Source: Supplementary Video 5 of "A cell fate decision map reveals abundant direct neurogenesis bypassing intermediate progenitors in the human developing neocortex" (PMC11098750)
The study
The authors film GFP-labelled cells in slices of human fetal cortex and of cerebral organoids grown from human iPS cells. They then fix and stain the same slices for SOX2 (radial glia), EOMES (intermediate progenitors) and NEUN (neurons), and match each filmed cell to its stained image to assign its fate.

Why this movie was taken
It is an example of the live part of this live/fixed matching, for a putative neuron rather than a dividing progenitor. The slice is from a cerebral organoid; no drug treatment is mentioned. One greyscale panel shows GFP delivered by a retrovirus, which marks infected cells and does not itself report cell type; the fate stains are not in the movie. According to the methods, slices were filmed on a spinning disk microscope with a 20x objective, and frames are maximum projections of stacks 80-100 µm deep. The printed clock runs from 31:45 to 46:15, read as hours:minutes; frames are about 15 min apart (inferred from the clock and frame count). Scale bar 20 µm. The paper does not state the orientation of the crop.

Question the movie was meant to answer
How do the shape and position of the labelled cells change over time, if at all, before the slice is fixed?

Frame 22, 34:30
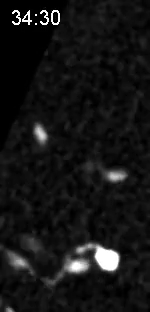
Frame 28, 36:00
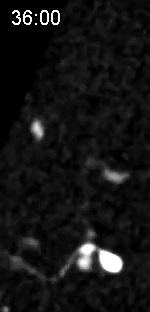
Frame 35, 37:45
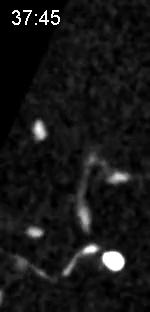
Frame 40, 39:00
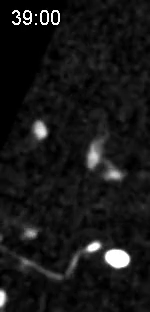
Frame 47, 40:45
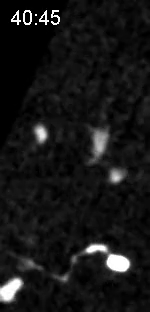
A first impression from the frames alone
A long process seems to change owner: it starts on a cell that later migrates away and ends in line with the neighbour's process. Seen: from 31:45 to about 34:30 the bent process tapers out of the lower cluster soma, while the brightest cell's short process has a separate free end. Between 35:00 and 36:00 that free end thickens and the bent process becomes continuous with it instead. The lower soma then leaves in another direction. The bent process stays traceable for about nine more hours, with no visible link to the departed soma. Inference: (a) it always belonged to the brightest cell and only passed under the lower soma; (b) the brightest cell's neurite grew onto the departing cell's process and followed it; (c) the migrating cell shed a process that survived beside, or joined to, the neighbour. Options b and c would be an unusual way to lay down a neurite track during migration. Notes 3, 4 and 10 reassign the owner but do not consider a handover. Overlap in the projection makes (a) the default.

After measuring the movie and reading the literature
Process seems to change owner; overlap is likelier
A thin process that appears to pass from a migrating neuron to its neighbour probably belonged to the neighbour already, with the migrating cell lying across it in the flattened image, but one movie without depth cannot prove whose it was.

This is one event in one movie, and the tests that would decide it, depth and membrane continuity, cannot be run on projected frames. What follows is a judgement of likelihood.

A long bent process first seems to leave the lower cell of a cluster, the cell the authors follow as a migrating neuron in Fig. 2e. After that cell moves away, the process lines up with its bright neighbour. That appearance is real. Whether the process changed owner is the question.

Two steps of the story fail. The process does not simply start at the lower soma: in 8 of 8 frames before the claimed switch, a spur projects above the soma on nearly the line the process occupies later. It exceeds two of three mirror controls in every frame; the third, contaminated by the neighbour's process, it exceeds in 5 of 8. And the neighbour's tip does not thicken because something joins it. Bright area there rises from 39 to 194 pixels while soma area below falls from 194 to 27, then returns to 43 after the soma has passed. The tip does not advance towards the spur.

Other measurements go against a simple overlap. The gap between spur and tip is no brighter than the halo between two bright bodies (44±6 against 42±16), so continuity is not shown. The process also dims as the soma leaves: the bend falls from 65 to 31 and the rising limb from 60 to 42, recovering by f44-69. A fixed window confirms the bend but not the rising limb. The left limb does not dim and the bend moves up several pixels, so focus, stretch or attachment could be responsible; so could loss of one supplier and refilling by another. My first version wrongly said that brightness did not change.

A gap is weak evidence for separation, since the same process shows breaks down to background in 8 of 35 later scorable frames with no soma there. The fixed image also shows breaks along the same zigzag in line with the bright cell. Stacks 80-100 µm deep, sampled every 4-5 µm at NA 0.45 and projected, favour such effects. In Video 16 a fibre also breaks beside a cell and becomes continuous again, which may be real regrowth and does not decide the matter.

I put overlap with the neighbour's own process at about 70%, a fibre from outside the crop at 13%, and the two handover versions together near 17%, of which about 15% would be a new finding. Neurons using and then leaving another cell's fibre are already filmed. The z-stacks from 33:15 to 37:00 would settle it.

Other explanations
(b) The bright cell's neurite joined or followed the departing cell's process. For: free end in f17-23, unresolved gap, and the dip then recovery of brightness. Against: the tip does not advance in f17-24 and the spur is already on the final route. About 10%.

(c) The migrating cell shed the process, which survived beside or joined to the neighbour. For: it meets that soma early, and bend and rising limb dim on departure. Against: left limb does not dim, no severing seen, brightness later recovers, which a cut-off piece would not do unless refilled. About 7%.

(d) The fibre belongs to a cell outside the crop and only lines up with the bright cell. For: it runs off the left edge, and joins the bright cell with breaks even when fixed. About 13%; an overlap, not a handover.

Focus or display artefacts alone cannot explain the soma's departure, but saturation and blur exaggerate contacts. Held frames affect only f1-10.

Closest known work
- PMC1950908 (opened, passages): nearest. Live imaging in slices; an interneuron uses a radial glial strand as a guide, then detaches. Same: a migrating soma on another cell's fibre that stays behind when it leaves. Differs: two-colour labelling separated the cells; here one colour and an unidentified fibre owner.
- PMC7822038 (opened, passages): review of glia-guided migration; ferret neurons switch fibres often.
- PMC4231986 (opened, passages): multipolar neurons extend an axon and then migrate trailing it. Differs: no visible link here after departure.
- PMC11473597 (search opening only): retraction fibres and migrasomes.
- PMC11098750 (source, opened): same field, no handover reported.
Left as new if (a) is right: nothing. A process passing from one neuron to another was not found in 6 searches.

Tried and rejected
- Bottleneck continuity, 38-58 in f17-23 against empty background p99 35: not accepted, because halo valleys are equally bright.
- Fixed-row brightness: pooled later frames and hid a dip. A second fixed window (65 to 40 to 42 to 84) suffered from the moving bend. Replaced by ridge following.
- Frame-to-frame motion correlation, 0.13 with the soma and 0.42 with the bright cell: detector unstable, not used.
- Video 16 as a benign crossing: withdrawn. Left-right linkage of its fibre is 55-76 in f10-14, 19-52 in f15-23, and 64-76 in f24-27 (background p95 39). Frames show the left part beading and vanishing, then returning. This may be real retraction and regrowth.
- Polar halo values, corrected: 64-110 at 140°, 75-116 at -160°, 44-57 at -60°, 39-57 at -120°; but 55-88 at 20° and 50-109 at 60°, so asymmetry is not unique to the spur.

